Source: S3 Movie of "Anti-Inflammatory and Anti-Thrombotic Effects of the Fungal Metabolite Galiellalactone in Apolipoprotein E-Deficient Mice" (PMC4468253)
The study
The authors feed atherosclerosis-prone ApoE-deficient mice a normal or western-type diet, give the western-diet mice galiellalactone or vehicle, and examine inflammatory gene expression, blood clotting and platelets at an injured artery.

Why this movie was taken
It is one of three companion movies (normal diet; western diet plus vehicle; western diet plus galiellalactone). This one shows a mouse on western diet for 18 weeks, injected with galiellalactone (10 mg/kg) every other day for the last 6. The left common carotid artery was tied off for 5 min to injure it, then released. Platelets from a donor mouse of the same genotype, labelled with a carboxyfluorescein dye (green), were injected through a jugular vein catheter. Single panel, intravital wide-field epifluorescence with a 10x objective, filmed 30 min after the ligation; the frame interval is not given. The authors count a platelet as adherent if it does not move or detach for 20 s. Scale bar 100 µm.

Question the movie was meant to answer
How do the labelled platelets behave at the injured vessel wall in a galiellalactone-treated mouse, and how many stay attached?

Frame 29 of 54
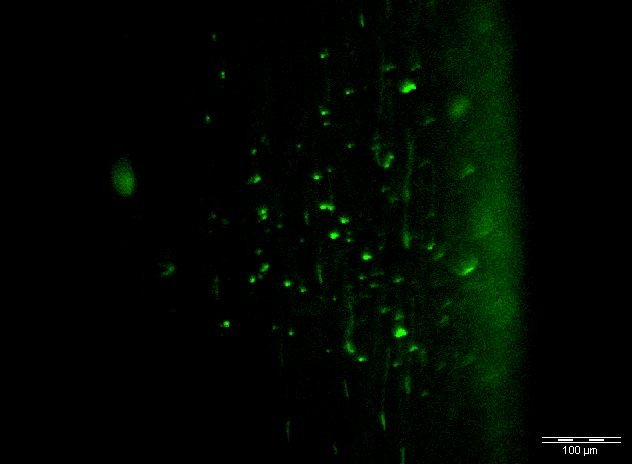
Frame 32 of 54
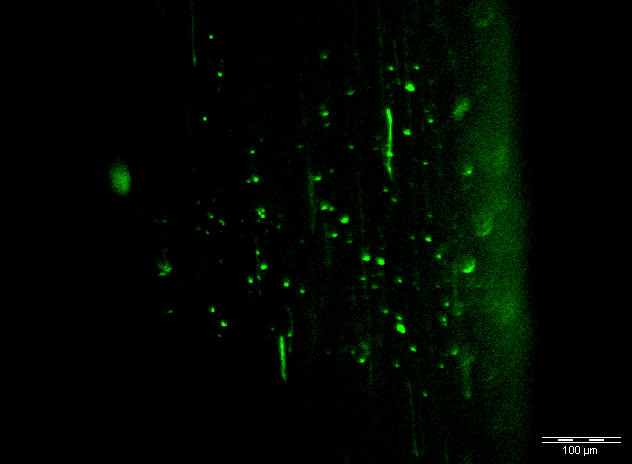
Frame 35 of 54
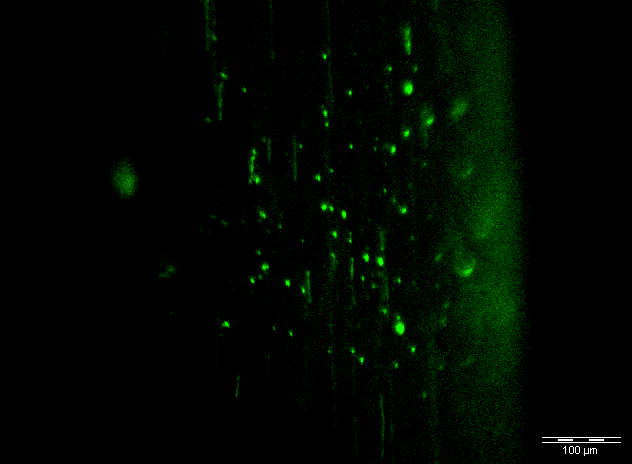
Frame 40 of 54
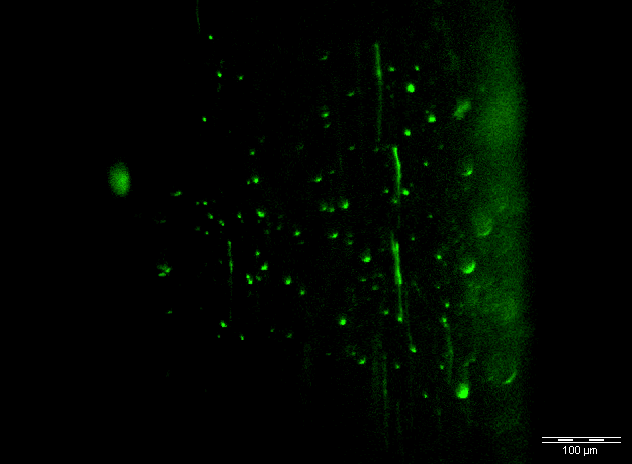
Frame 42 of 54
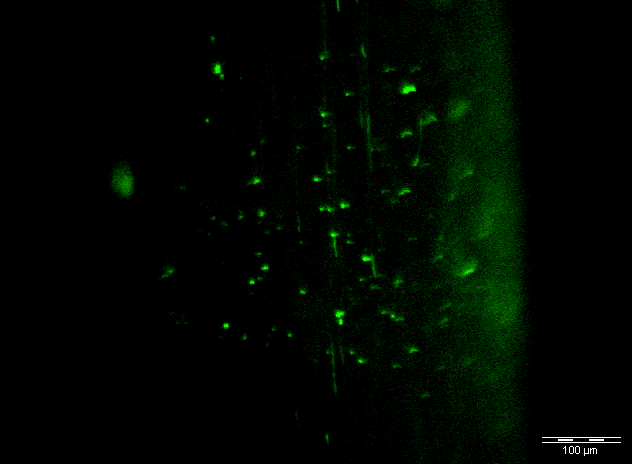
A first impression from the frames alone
A creeping newcomer brakes on nearly the same spot another body had just vacated. Frames: a body landing at frame 28 keeps its site until about frame 42, shifts slightly at 43 and is gone at 44. A newcomer appears upstream at frame 44, creeps quickly and then slowly toward the vacated site, and from about frame 50 to 54 rests within roughly 1–3 µm of it by eye. Small neighbours stay fixed. The earlier notes saw the approach but not that it ends where the last body sat. Inference: the wall may carry discrete adhesive spots (exposed collagen, von Willebrand factor, fibrin, or an unlabelled mouse platelet), or the first body left sticky material behind. Creep would then end at a site, not at a time set by integrin activation. One case could be chance.

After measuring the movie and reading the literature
One platelet stops where another had sat
In an injured mouse artery, one labelled body slid along the wall and stopped about 3 µm from where another had just let go, but it was the only one of 60 sliding bodies in three movies to do so, so it is most likely a coincidence.

The strongest tests went against the proposed meaning: only 1 of 60 creeping bodies in three movies, the index case itself, ended within 2.5 px of a bright vacated site (main 1 of 14, normal diet 0 of 7, vehicle 0 of 39), and 23 of 29 creepers that stopped had no vacated site within 8 px. The decisive test, labelling wall proteins and host platelets, cannot be run on these files.

What is seen is real. With frames aligned to 57 fixed spots (median residual 0.35 px), the site is dark until frame 28, occupied through 43 and empty in 44-45. In frame 44 a compact body appears about 18 px (22 µm) below. It moves up, fast and then slowly with a pause, and rests in frames 50-54, 2.3 px (2.9 µm) from the first body's long-held place and about 6 µm from where that body was last seen. The offset is mainly sideways, so the two places are close but not identical.

The question was whether creep ends at a place on the wall. Bodies landing on this artery usually creep a few micrometres the same way (median 3.1 px in the main movie), and 41 of 60 longer creepers slow down. A slowing stop is therefore ordinary. Placing stops at random along their lanes gives one match or more in about 16-17% of trials, before allowing that the case was picked by eye.

Some numbers lean the other way. Only 5 of 60 creepers travelled a distance that would have landed them this close. Including dim spots gives p about 0.01, probably through flicker. The vehicle movie has 3 bright stops of 54-64 on vacated sites against 0.34-0.60 expected and paired touches; but the field is crowded, the hits are unclear by eye, and none is a creeper. The normal-diet movie had almost no power.

That the newcomer is a second body is inferred. Brightness mostly overlaps. A body appearing below a departed one looked too frequent (3 of 27 against 0.46), but two of the three were tracking breaks. Upward flow is inferred from creep; landing streaks are ambiguous.

The source passages and Fig 3 count stationary platelets only. Rolling and detachment on VWF are known. What remains is one event compatible with chance; a lasting sticky spot is possible but unproven.

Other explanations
1) Focal adhesive patch (VWF, collagen, fibrin, host platelet), about 20%. For: two bodies slowed in one 3 µm zone; vehicle movie, 3 of 54-64 stops within 2.5 px against 0.34-0.60 (p 0.004-0.016), and short touches there pair up (24 vs 10.3 below 3 px); main-movie touches cluster below 8 px (19 vs 8.0). Against: 0 of 39 vehicle creepers ended on a bright vacated site within 2.5 px (1 within 4 px), so its three hits do not show creep ending at a site; those patches are crowded and blink; main touches do not cluster below 3 or 5 px (1 vs 1.13; 4 vs 3.13), and normal-diet touches do not at any radius. The vehicle touch pairing may reflect dense fields. 2) Residue left by the first body, about 5%: same predictions; nothing visible at the empty site; unlabelled residue untestable. 3) Same body, thrown back about 20 px between frames 43 and 44 and returning, about 10%. For: never seen together; similar brightness; 3 of 27 main departures were followed at once by a body 8-30 px below, against 0.46 at random dates, p=0.01. Against: by eye two of those three are not departures, the resident is still there, leaving the index case alone, 1 of 27; other movies 0 of 20 and 7 of 108 (expected 7.29). Flow direction is inferred: net creep is up in nearly all bright arrivals (down >2 px: 0 of 30, 0 of 14, 2 of 94), and after departures streak excess is above 8 to 1 in main, 4 to 2 and 32 to 18 elsewhere; but landing frames disagree (6:6, 5:10, 53:31) and one lander has its streak above. Vehicle departures are followed by a body above in 12 of 108 (expected 5.74, p=0.01), which fits bodies hopping up. 4) Registration artefact, below 1%.

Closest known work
Nearest paper opened: PMC7488753 (read by search terms): single platelets and VWF-platelet aggregates roll along VWF-coated channels and strings detach. Same: movement along the wall with flow, then detachment. Differs: uniform coating in vitro, successive use of a site not addressed in the passages read; it lists Savage 1996 (arrest on fibrinogen, translocation on VWF; not opened). PMC3197646 (opened): platelets adhere only to printed collagen or fibrinogen with micron precision. Same: wall pattern at micron scale can set position. Differs: in vitro spreading, no successive occupants. PMC8652131 (abstract only): endothelium-anchored VWF strings recruit platelets; no vacated-site observation. Left as new: a single in vivo stop 2.9 µm from a vacated site, compatible with chance. Nine searches found no report of successive platelets at one vacated arterial site, in open-access titles and abstracts only.

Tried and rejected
First reoccupation test: zero hits, but it missed the known case, so not used as a null. Looser test with dim spots (p about 0.01 in the main movie): rejected, two of three extra-close hits look like fixed dim spots blinking. Apparent second reuse at y about 260, frames 22-25 and 30-37: the bodies are about 14 px apart sideways. Recurrent short touches near (338,251) in frames 30, 35, 44, 50: an unfiltered count gave 6 vs 1.9 pairs below 3 px, p=0.01, but after removing flickering residents 1 vs 1.13. Excess of bodies appearing below just-departed ones (3 of 27): two are tracking breaks.

